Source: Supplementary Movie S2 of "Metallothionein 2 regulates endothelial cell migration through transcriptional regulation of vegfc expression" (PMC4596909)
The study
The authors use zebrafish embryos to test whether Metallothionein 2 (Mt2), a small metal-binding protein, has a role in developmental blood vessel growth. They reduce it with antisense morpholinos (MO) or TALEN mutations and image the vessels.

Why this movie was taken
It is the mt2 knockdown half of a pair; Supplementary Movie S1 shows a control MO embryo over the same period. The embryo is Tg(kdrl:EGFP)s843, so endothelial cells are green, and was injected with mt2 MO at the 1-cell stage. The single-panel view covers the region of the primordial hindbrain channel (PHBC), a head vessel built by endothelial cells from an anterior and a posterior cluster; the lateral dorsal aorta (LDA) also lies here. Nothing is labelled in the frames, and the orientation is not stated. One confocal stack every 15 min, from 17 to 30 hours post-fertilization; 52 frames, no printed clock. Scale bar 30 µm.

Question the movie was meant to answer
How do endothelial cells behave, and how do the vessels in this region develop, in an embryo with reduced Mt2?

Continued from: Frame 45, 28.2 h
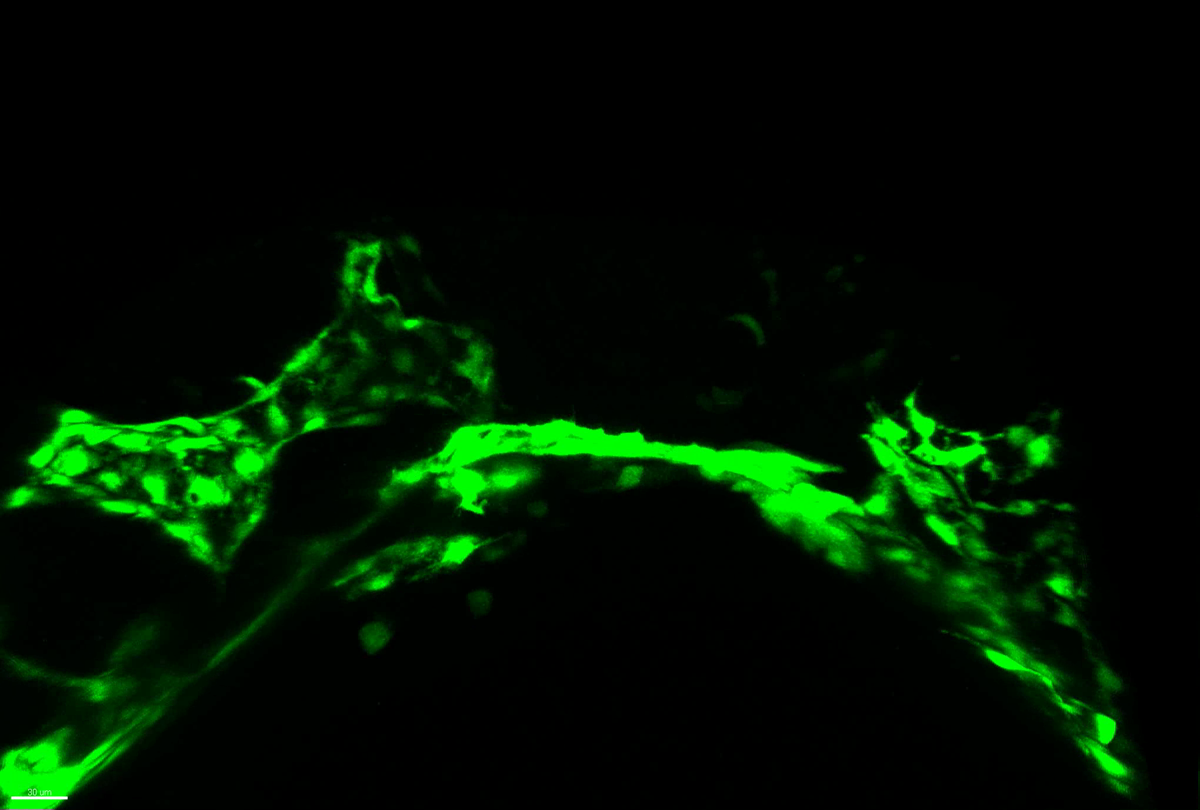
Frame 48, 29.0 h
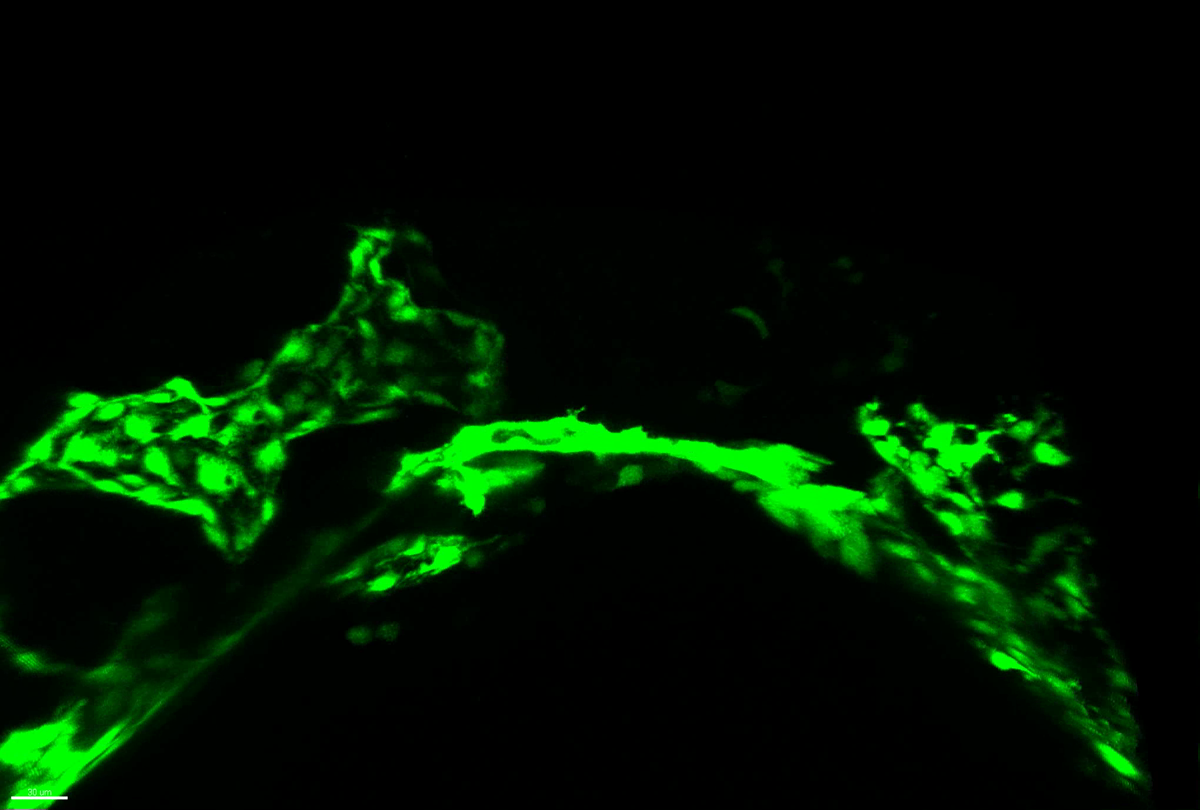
Endothelial cells in the arc, the probable LDA, may be starting to open a lumen: by 29.0 h the fine dark streaks near the first group's end have become one winding slit about 40 µm long, bounded by reporter on both sides. In other vessels, apical membranes separate into such slits, but this could also be a gap between overlapping cells, and earlier openings closed. The arc stays joined, so low Mt2 does not block its maintenance here.

The PHBC remains unjoined. The anterior sheet's front creeps only a few micrometres along the arc, and the posterior spiky cells become more rounded and clustered, suggesting retraction or rearrangement, so about 185 µm still lies between them. In the mesh, edge cells stretch further and form a double border on one side, while its pointed corner becomes blunt. Cells now cross the widened neck, which weakens the idea of a single open lumen there. The trailing strand loses its bright compact cell and thin process.

Beneath the inner cord, the round cell that left it becomes two-lobed by 28.5 h and two bodies by 29.0 h, each covering about half the earlier area. It may have divided, which would mean it is viable, although a second cell passing at another depth remains possible.

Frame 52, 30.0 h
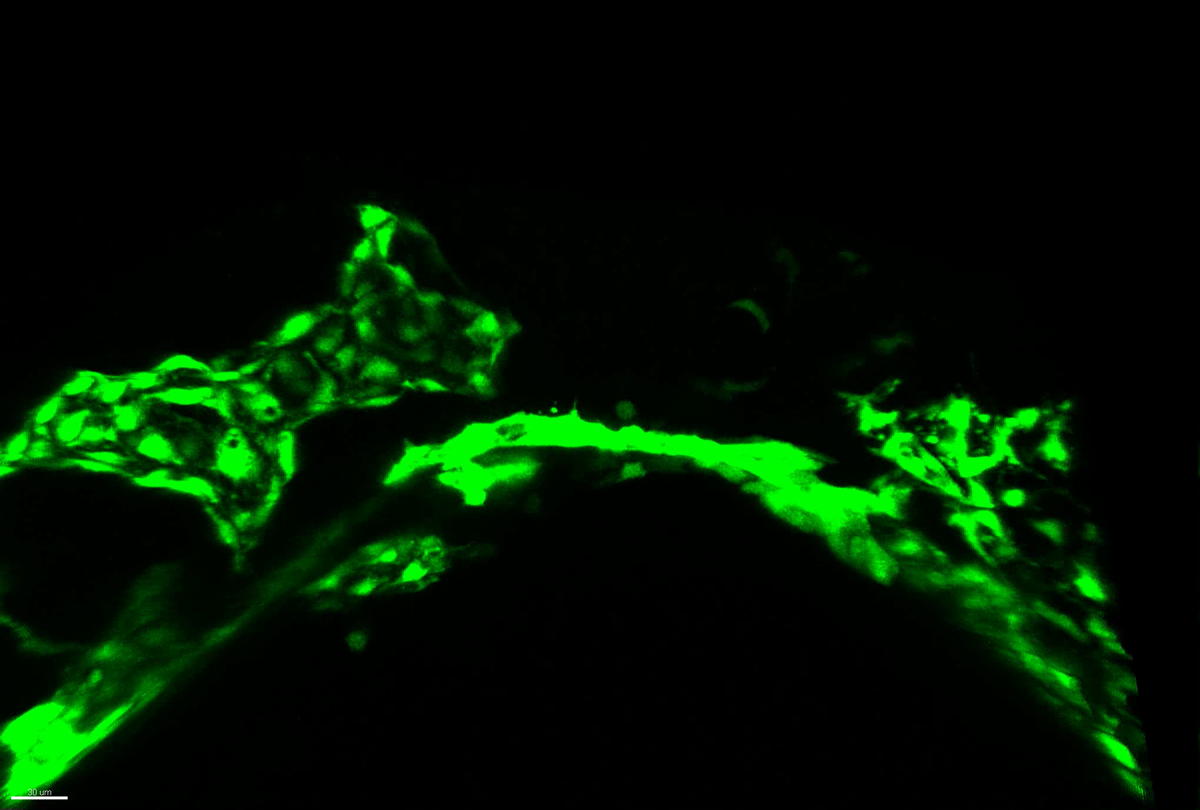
By 30 h this low-Mt2 embryo has a joined arc, probably the LDA, but no continuous PHBC: the anterior sheet and the posterior spiky cells are still about 165 µm apart, while the control has had an unbroken channel for several hours. The sheet pushes two points out from its blunt front, and the posterior cells spread into a net again with one side reaching a little toward it, so both groups are active but not meeting. Only dim, scattered cells lie between them.

The arc's winding slit breaks up by 29.5 h and shrinks to a small pocket. It was either a gap between overlapping cells or a lumen that failed to stabilise; rising reporter signal, now saturating much of the arc, could also hide a narrow opening.

In the mesh, a star-shaped interior cell stretches into a spindle by 29.7 h, and a dark space opens beside it, perhaps a new lumen. The blunt corner regains a fine process toward the cord below. At least two cells contain round holes, probably vacuoles. The second group sends an arm toward the spiky cells. The inner cord shortens and loses its outer processes.

Of the paired bodies beneath it, one dims away by 29.5 h and the other keeps its reduced size. This fits one body leaving the imaged depth or losing reporter more than the two merging.

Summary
Endothelial precursors build vessels by migrating, aligning into cords, joining and hollowing out; kdrl:EGFP marks the cells, not flow. At 17.0 h this low-Mt2 embryo had a slender cord and separate cell groups. These joined at about 19.5 h and thickened into an arc that lasted to 30 h. The paired control forms the same arc at nearly the same age, and its layout identifies the arc as most likely the LDA.

The PHBC should form as a second, outer arc above it. On the anterior side, cells formed a mesh by 20.6 h and sent out an arm that reached only the near end of the LDA by 22.4–23.9 h. It then became a broad sheet with a stalk, probably the future middle cerebral vein. On the posterior side, a lone cell's region filled with spiky cells that repeatedly spread, clustered and branched in place. The two sides were about 200 µm apart at 23.9 h, 195 µm at 25.7 h and 165 µm at 30.0 h.

The cells opened several spaces: a ring at 21.3–22.4 h, a slit in the second group at 26.2 h and one in the arc at 29.0 h. These closed or shrank, so they do not establish a lumen. Mesh spaces remain at 30.0 h, but their enclosure is unproven.

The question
With Mt2 reduced, the LDA still assembles but the anterior and posterior PHBC clusters do not connect by 30 h. Compare the empty route above the arc at 23.9, 26.9 and 30.0 h with the control, where the arms are about 60 µm apart at 22.4 h, nearly touching at 23.9 h (its authors give about 23 h for the connection) and continuous by about 25 h. Endothelial cells can still elongate, make processes, join and persist here, so vessel formation is not abolished; what fails is the spreading of PHBC cells along the hindbrain. The bulky second group is not a defect, because the control has one too. The comparison is one embryo against one, so how often this happens and whether the gap would close later are not shown. Nor does the movie report cell number, death, metal levels or signalling, so the route from Mt2 to migration is unknown.

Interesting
First, both ends of the PHBC fail, in different ways. In the control the anterior arm advances nearly 40 µm/h between about 20 and 21.3 h, and the posterior cells then cross most of the remaining gap. Here the anterior front appears late and creeps about 5 µm/h after 23.9 h, while the posterior cells stay active but make no lasting advance. Lost guidance, fewer cells or altered adhesion could explain this. Nuclear tracking and local rescue of Mt2 on either side would separate them. Since hindbrain central arteries sprout from the PHBC at about 35 h (PMC12293849), a lasting gap should leave them without a source; that is a prediction.

Second, the arc's openings do not last: its 29.0 h slit is only a small pocket by 30.0 h. Lumens may fail to stabilise, cells may slide apart and together, or saturating reporter may hide a narrow opening. An apical marker such as Podocalyxin and dye injection, compared with controls, would help.

Third, a round, kdrl-positive cell leaves the cord beneath the arc at 27.2–27.5 h and travels roughly 50 µm by 28.2 h without joining a vessel, dimming as it goes. It is probably myeloid, with moderate confidence. A macrophage or neutrophil reporter and faster imaging would resolve this.

